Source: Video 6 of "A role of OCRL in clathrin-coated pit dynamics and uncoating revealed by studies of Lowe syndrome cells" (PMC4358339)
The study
OCRL removes the 5-phosphate from the membrane lipids PI(4,5)P2 and PI(3,4,5)P3; its mutation causes Lowe syndrome. The authors use skin fibroblasts from a patient, which lack OCRL, to study endocytosis and the actin cytoskeleton, and put normal or mutant OCRL back into them.

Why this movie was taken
It belongs to the part on actin organisation in patient cells. A living Lowe syndrome fibroblast expresses GFP-OCRL D523G, a catalytically inactive mutant (the frame label says only GFP-OCRL), and mCherry-CH Utrophin, a probe for F-actin (label UTR-Cherry). Left: GFP-OCRL alone, inverted grey (signal is dark). Middle: UTR-Cherry alone, inverted grey. Right: merge, OCRL green, F-actin red, overlap yellow; a white arrow is drawn in the first frame. The printed clock runs 00:00 to 03:00, read as min:s, over 46 frames (about 4 s apart if evenly spaced). Each panel has a scale bar; its length is not stated. Probably spinning disk confocal.

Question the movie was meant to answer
Where is the inactive OCRL relative to F-actin structures in a patient cell, and how do the two signals behave over time?

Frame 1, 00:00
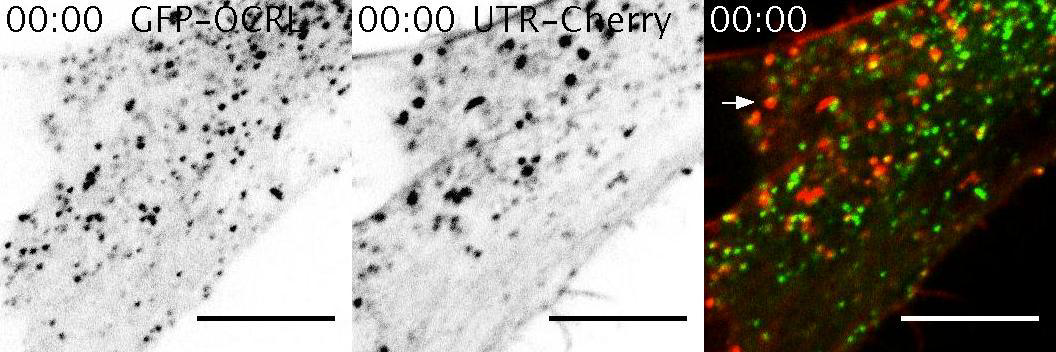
The skin fibroblast lacks its own OCRL, so GFP-OCRL D523G shows where the enzyme is recruited while leaving PI(4,5)P2 undegraded. Work in other cells places OCRL on late-stage clathrin-coated pits and vesicles, early endosomes and the Golgi region, held there by clathrin, AP-2, Rab5 and adaptors such as APPL1. By removing PI(4,5)P2, it normally helps a new vesicle shed its coat and stop recruiting actin nucleators; PI(4,5)P2 that persists can keep N-WASP and Arp2/3 building actin on the membrane. The movie asks whether inactive OCRL sits on such actin-coated structures and moves with them.

At the start, the cell carries many discrete OCRL puncta, probably coated pits, vesicles and endosomes, and F-actin is concentrated in abundant foci, some larger than the OCRL spots, over only faint fibres and a thin cortical edge. The two overlap partially: many OCRL puncta have little actin, several actin foci have little OCRL, and others touch or coincide. Most telling is an elongated, curved actin body with an OCRL punctum against one end, the arrangement expected of a vesicle capped on an actin comet. Whether actin is pushing it cannot be judged from one frame. The arrowed focus near the cell edge is mostly actin, with weak OCRL.

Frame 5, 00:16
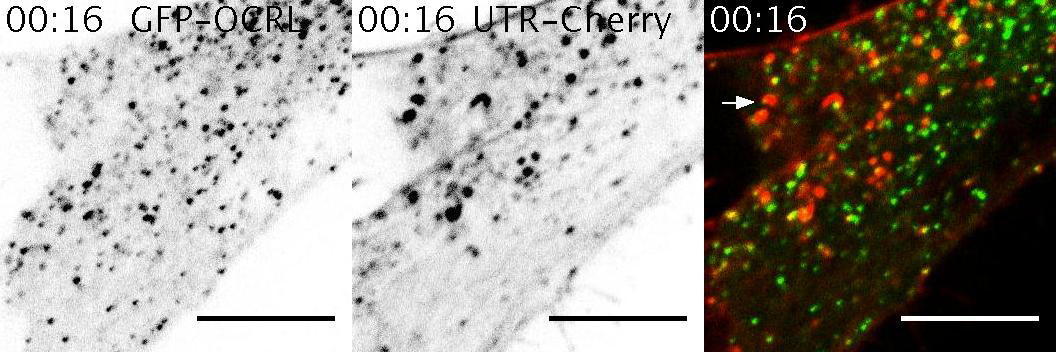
Some actin foci are now behaving as comets, which strengthens the earlier reading of the curved body. Its OCRL-bearing end advances and turns while the opposite end shortens slightly, so it bends into a hook with the OCRL punctum still at the advancing tip. That is expected if actin polymerises against the vesicle membrane and older filaments disassemble behind; persistent PI(4,5)P2, probably acting through N-WASP and Arp2/3, could sustain this.

In the actin cluster deeper in the cell, an extension emerges within about 4 s, elongates away by 8 s, then curls into a compact comma-shaped body by 16 s. OCRL is not clear on it, so its cargo is uncertain. The arrowed focus stays nearly in place but broadens and becomes asymmetric, perhaps an actin shell beginning to break symmetry, with OCRL still weak.

Most other foci and many OCRL puncta barely move, so only a minority are propelled; whole-cell drift cannot explain these shape changes.

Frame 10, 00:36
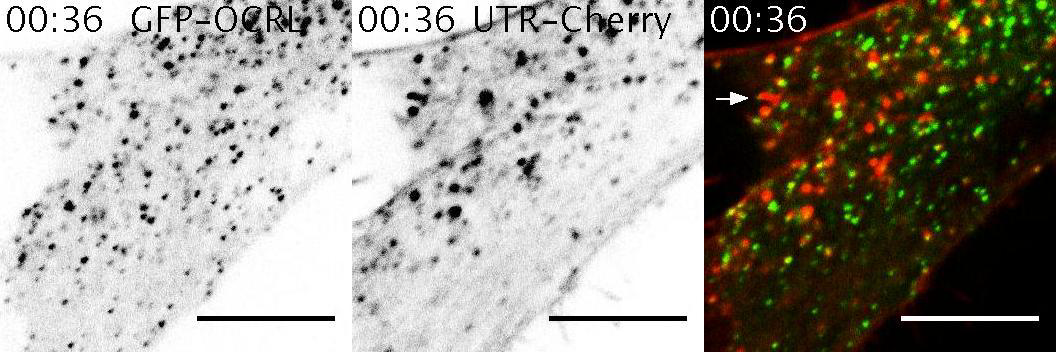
The actin on the arrowed structure has now broken symmetry, as suspected earlier. From about 00:24 the broad cap draws out into a short, bent comet about half as long again, and by 00:36 it is elongated and partly forked, with a narrow end toward the cell edge. A weak but discrete OCRL punctum rides that narrow end through 00:36, moving edgeward with it while the inner end stays nearly in place. That is the arrangement expected of an OCRL-bearing vesicle at a comet tip, though its small advance leaves propulsion only probable.

The hooked comet does the reverse: within about 8 s it rounds into a compact, strong actin focus. Its OCRL punctum stays beside it, but a small gap opens by about 00:32. The actin may have curled up or turned along the optical axis, while the OCRL membrane separated from it; a second punctum taking its place is also possible. OCRL contact with a comet may therefore be transient.

The comma-shaped body also rounds up, while a group of actin foci in the middle of the cell becomes an irregular, streaked patch without clear OCRL. Comets thus form and collapse within tens of seconds, and most OCRL puncta remain free of them.

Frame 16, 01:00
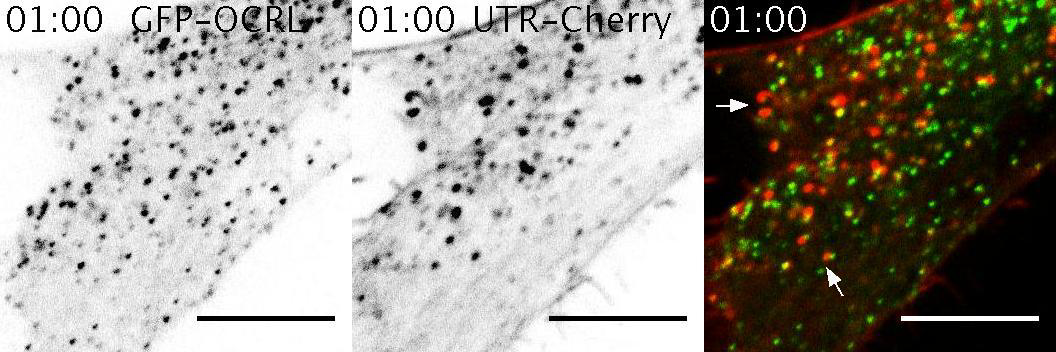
The cell's actin structures now lengthen, separate and collapse over seconds, consistent with brief bursts of polymerisation. The arrowed comet holds a curved arc through about 00:56, with weak OCRL still at its outer tip until about 00:44 and a faint haze of actin on its inner side. It then shortens into a compact body by 01:00; its growth has probably fallen behind disassembly, though it may also have tilted along the optical axis.

The large focus left by the hooked comet shows the clearest link to OCRL. The OCRL punctum beside it, apparently the one that led the comet, gains actin from about 00:44 and becomes a smaller companion where the two signals overlap, so actin may be building up again on an OCRL-bearing membrane. From the other side of the large focus, a thin streak extends away by 00:52 without clear OCRL, then halts. Near the upper edge, one irregular focus separates into two.

In two streaked actin patches deeper in the cell, actin peaks at about 00:44 to 00:48 and then weakens, while OCRL there more than doubles in one and rises by about half in the other. OCRL may be joining membranes as their actin turns over, or existing puncta may be drifting in. A second arrow now marks a small focus with adjoining actin and OCRL, a candidate new comet that has yet to show movement. Many OCRL puncta still lack strong actin.

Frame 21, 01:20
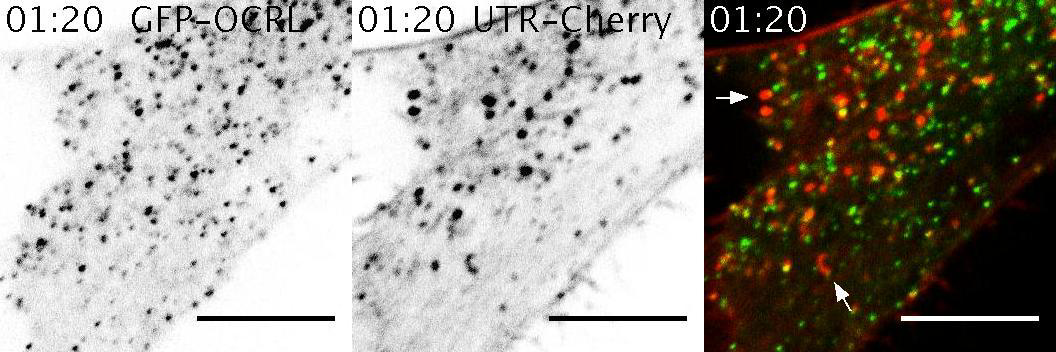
The second arrowed structure now confirms the suspicion that it was a nascent comet. Its actin stays a small focus until about 01:12, then lengthens by 01:16 and bends into an open arc by 01:20. This lag followed by quick growth fits actin building up locally before it breaks symmetry and polymerises in one direction. The OCRL that adjoined the focus at 01:00 fades, and only a weak punctum sits at the arc's advancing end by 01:20, so an OCRL-bearing tip is suggested but not secure.

The first comet does not restart: its actin stays nearly in place as one compact, rounded focus beside a separate neighbouring focus that has been there from the start. Near the upper edge, the two foci that had separated fade by about 01:12, probably by disassembly, although movement out of focus is possible. One of the streaked patches loses more than half its actin by 01:20 and leaves a persistent chain of OCRL puncta, while a diffuse actin spot close by condenses into a focus by 01:08. Beside the large deeper focus, the smaller companion persists and strengthens slightly.

Actin assembly thus rises and falls independently at neighbouring sites, favouring local triggers. Many OCRL puncta still lack strong actin, so OCRL recruitment alone does not predict a comet.

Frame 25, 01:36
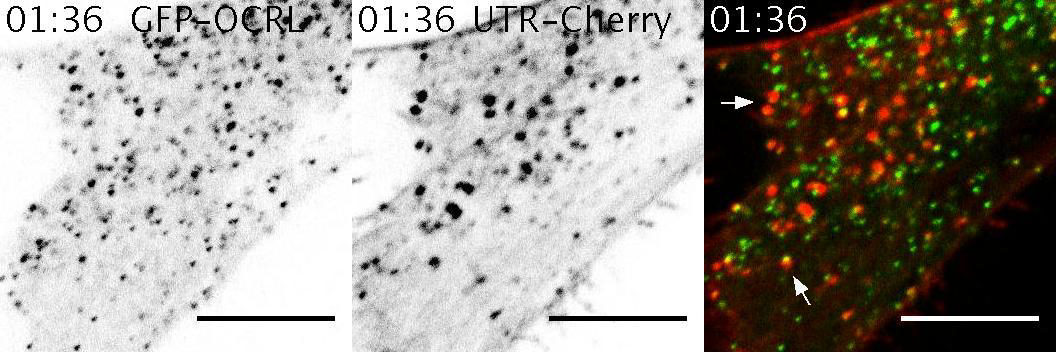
The second arrowed comet now travels. Its arc straightens by 01:24 and advances toward the cell's lower margin, while the rear fades and mainly a compact focus remains by 01:32. Growth at the front with disassembly behind would explain this. A weak OCRL punctum stays at the leading end until about 01:28, but the stronger punctum beside the focus at 01:36 lies on its trailing side, so an OCRL-capped tip is probable only for the early part of the run.

A newly arrowed focus pairs OCRL and actin more convincingly. They stay in contact as actin shifts from one side of the OCRL punctum to another and strengthens around 01:32, with little net travel. A lopsided actin cap on a turning vesicle is a likely explanation.

Deeper in the cell, actin surges between 01:32 and 01:36: two neighbouring foci become one crescent around an OCRL punctum, and a nearby focus enlarges with OCRL at its edge. Local nucleation on OCRL-bearing membranes is plausible, though merging or movement into focus could contribute. The first comet remains a compact focus beside its separate neighbour.

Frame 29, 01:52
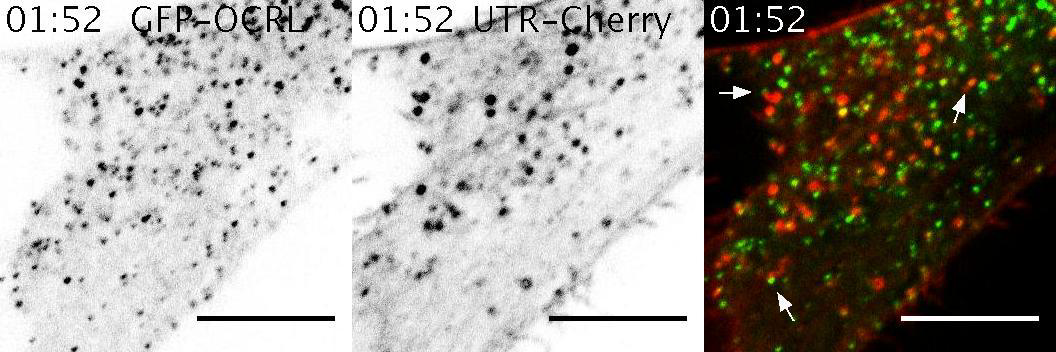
The lower arrowed structure now gives the clearest OCRL-tipped comet so far. What looked at 01:36 like a lopsided cap on a turning vesicle was probably a comet about to start. The OCRL punctum swings around its actin focus by about 01:44, then advances with actin trailing as a lengthening tail. By 01:52 the tail is longer but fainter, as expected if actin polymerises at an OCRL-bearing membrane while older filaments disassemble. Persistent PI(4,5)P2 may sustain this, since the recruited OCRL cannot degrade it.

Deeper in the cell, the actin surge is brief. The large focus stretches into a rod by 01:40, with OCRL signal near one end, then shrinks by 01:52. The neighbouring crescent also compacts, but its OCRL punctum stays beside it. Near the lower margin, another OCRL punctum loses most of its adjoining actin yet persists, so actin can turn over while OCRL remains on the membrane. A newly arrowed pair toward the upper edge has shown no propulsion yet.

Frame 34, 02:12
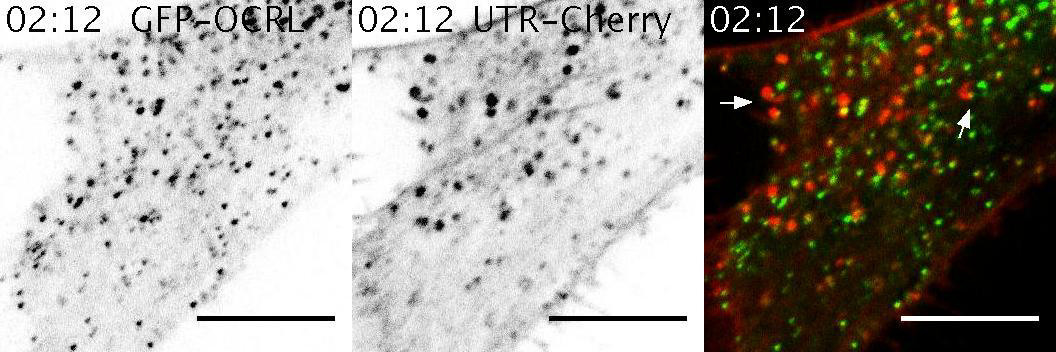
The lower OCRL-tipped comet completes its run, strengthening the case that actin assembly propels an OCRL-bearing vesicle. The OCRL punctum leads toward the lower cell margin until about 02:00, with its bent actin tail following. It then slows and dims; the tail remains drawn out at 02:04, shrinks to a compact focus by 02:08 and is faint by 02:12. Nucleation at the membrane has probably fallen behind disassembly, although a small focal shift may add to the fading.

The first comet restarts: its actin opens into a crescent by 02:00, stays curved through 02:08, then gathers at its outer end by 02:12. A weak OCRL punctum lies at the outer tip until about 02:04, then on the concave side as that end thickens. The same site can therefore probably fire repeated bursts with OCRL beside the growing actin.

The actin toward the upper edge strengthens and, from 02:08, moves off the bright OCRL punctum it had adjoined, which stays behind. A smaller OCRL punctum sits at its displaced end as it bends by 02:12, so symmetry is probably breaking around a different membrane. In the lower cell body, an actin focus without clear OCRL becomes a hollow ring by 02:00 and fades by 02:12, perhaps an actin shell around a larger vesicle.

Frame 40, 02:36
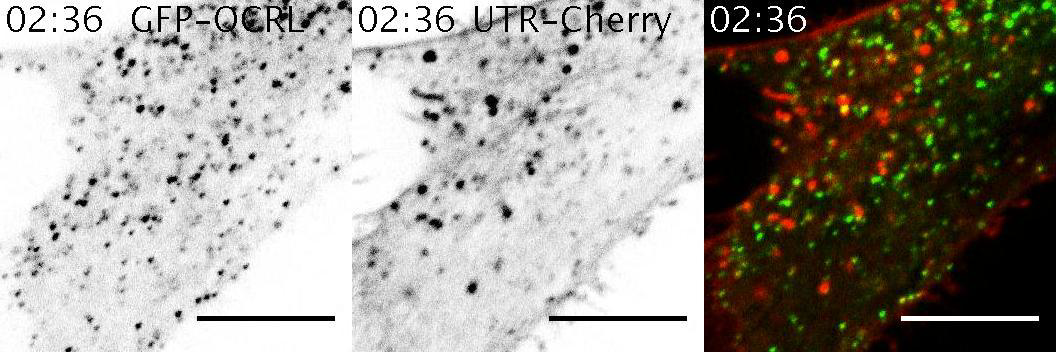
The actin toward the upper edge now becomes a comet, confirming the suspected build-up. By 02:16 it has drawn out with weak OCRL signal at its leading end; that end advances by 02:20 as the tail lengthens and thins, and only faint actin remains by 02:24. The brighter OCRL punctum nearby stays in place, so it was a neighbour and not the cargo. A single burst of polymerisation behind an OCRL-bearing vesicle, outpaced within seconds by disassembly, would explain this, though movement out of focus could also contribute.

The first comet fires again: its compact actin becomes a rod by 02:24 and a long, wavy comet by 02:36. Its outer end stays near the cell edge while its inner end extends deeper. A bright OCRL punctum lies close to the inner part around 02:20 to 02:24 and then parts from it; only weak OCRL lies near the inner end afterwards, so an OCRL-bearing tip is possible but unproven. The actin focus above it enlarges and rounds up without comparable elongation.

Near the large deeper focus, OCRL and actin stay overlapped on the companion without propulsion. In the lower cell body, a focus strengthens about threefold in area within 4 s at 02:16, where the second comet had run down, with weaker OCRL puncta at and within it. Actin can thus re-ignite at an OCRL-bearing site, yet co-recruitment and comet motion remain separable.

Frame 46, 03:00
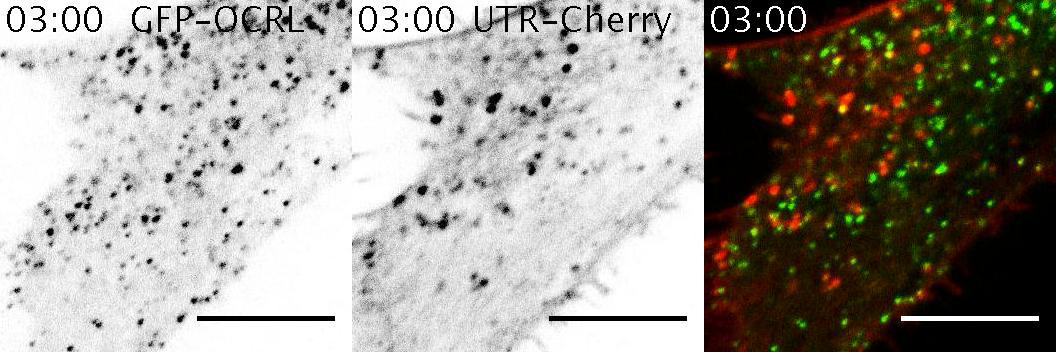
The first comet ends its burst by gathering into a head. Its actin stays long and wavy until 02:40, the inner end curls and strengthens at 02:44, and by 02:48 a compact focus sits deeper in the cell, trailed by a thinning strand that is faint by 03:00. Assembly at one end with disassembly behind would explain this. The cell edge is drawing back here and its neighbour trails a similar strand, so a retraction fibre could form part of the tail. Weak OCRL puncta lie beside the curling end and the head, but none forms a clear cap.

In the lower cell body, a new burst follows OCRL most directly: OCRL strengthens at 02:44, actin surges beside it at 02:48 with OCRL at one end, and both have faded by 03:00. This order fits nucleation on an OCRL-bearing membrane, though both could have moved through the focal plane. A nearby focus splits and forks. The rounded focus above the first comet fades in place by about 02:56, while farther down paired foci become an irregular chain beside OCRL puncta from about 02:52. The large deeper focus keeps its overlapping OCRL without propulsion.

Over the movie, inactive OCRL is recruited to membranes that contact or sometimes lead actin comets, but most puncta never lead one. Without an active-OCRL comparison here, a role for persistent PI(4,5)P2 remains inferred.

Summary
In this OCRL-null fibroblast, the catalytically inactive OCRL is still recruited to many puncta, probably coated pits, vesicles and endosomes. F-actin gathers in foci that intermittently become comets. At 00:00 an OCRL punctum caps one end of a curved actin body, which bends into a hook by 00:16 and rounds up by 00:36; the punctum then gains its own actin. The focus near the cell edge breaks symmetry around 00:24 with weak OCRL at its tip, compacts by 01:00, and elongates again near 02:00 and 02:20–02:40. Another comet forms and travels from 01:16 to 01:32. The clearest OCRL-led run lasts from about 01:44 to 02:00, with its tail fading by 02:12; briefer OCRL-associated bursts follow at 02:16–02:24 and 02:44–03:00.

Polymerisation against a membrane, with disassembly behind, explains these bursts. In other work, PI(4,5)P2 with PI(3)P drives comets through SNX9, Cdc42, N-WASP and Arp2/3, and OCRL-knockout cells form comets that added OCRL abolishes (PMC5674896). Undegraded lipid therefore probably sustains them, but neither the lipid nor the nucleators are seen here.

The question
Largely answered for location, not for cause. About a quarter to a third of OCRL puncta have an actin focus at the same place, roughly three times the chance level; about half have little or no local actin, and several large actin foci lack clear OCRL. OCRL is best placed at a comet tip at 00:00–00:16 and, with visible travel, at about 01:44–02:00. Weaker puncta track the tip near the cell edge (00:20–00:44, 01:52–02:04) and the comet at 02:16–02:24. Actin changes shape within 4–20 s, while some OCRL puncta outlast it. Companion movies show comets in a patient cell expressing only the actin probe (Video 5) and their loss after plasma-membrane PI(4,5)P2 depletion (Video 8), so inactive OCRL is not needed to make them and a lipid role is plausible. Yet comets there lacked a PI(4,5)P2 probe until they touched the plasma membrane (Video 9), so lipid on the moving vesicle is not shown. This movie shows inactive OCRL accompanying comets, not that its inactivity causes them; that needs a matched cell with active OCRL.

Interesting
1. The actin site near the cell edge fires repeatedly (00:24, 02:00, 02:20), with weak OCRL at its tip in the first two bursts; the place where the second comet ran down also re-ignites at 02:16 with OCRL. A retained OCRL-bearing membrane with nucleators could restart polymerisation. Confidence is moderate, because neighbouring puncta could be confused. Track SNX9, N-WASP and a PI(4,5)P2 probe there in three dimensions.

2. In two deeper actin patches, OCRL accumulates as actin weakens (00:44–01:20), and a chain of OCRL puncta remains in one; at 02:44–02:48 the order is the opposite, OCRL first. OCRL may follow actin on some membranes and precede it on others. Confidence is moderate, since puncta can drift in. Strong actin foci also favour one side of the cell, while OCRL puncta populate both. Follow single puncta with clathrin, APPL1 and Rab5 markers, then recruit a 5-phosphatase locally.

3. The concave cell edge draws inward by up to about a third of the scale bar by 03:00, leaving thin actin fibres, while the opposite margin moves outward and grows more short spikes. The cell is probably shifting its body sideways, carrying nearby puncta a smaller distance with it. Confidence in the edge shift is high; its relation to OCRL or phototoxicity is unknown. Image membrane and adhesion markers at lower light, comparing active and inactive OCRL.

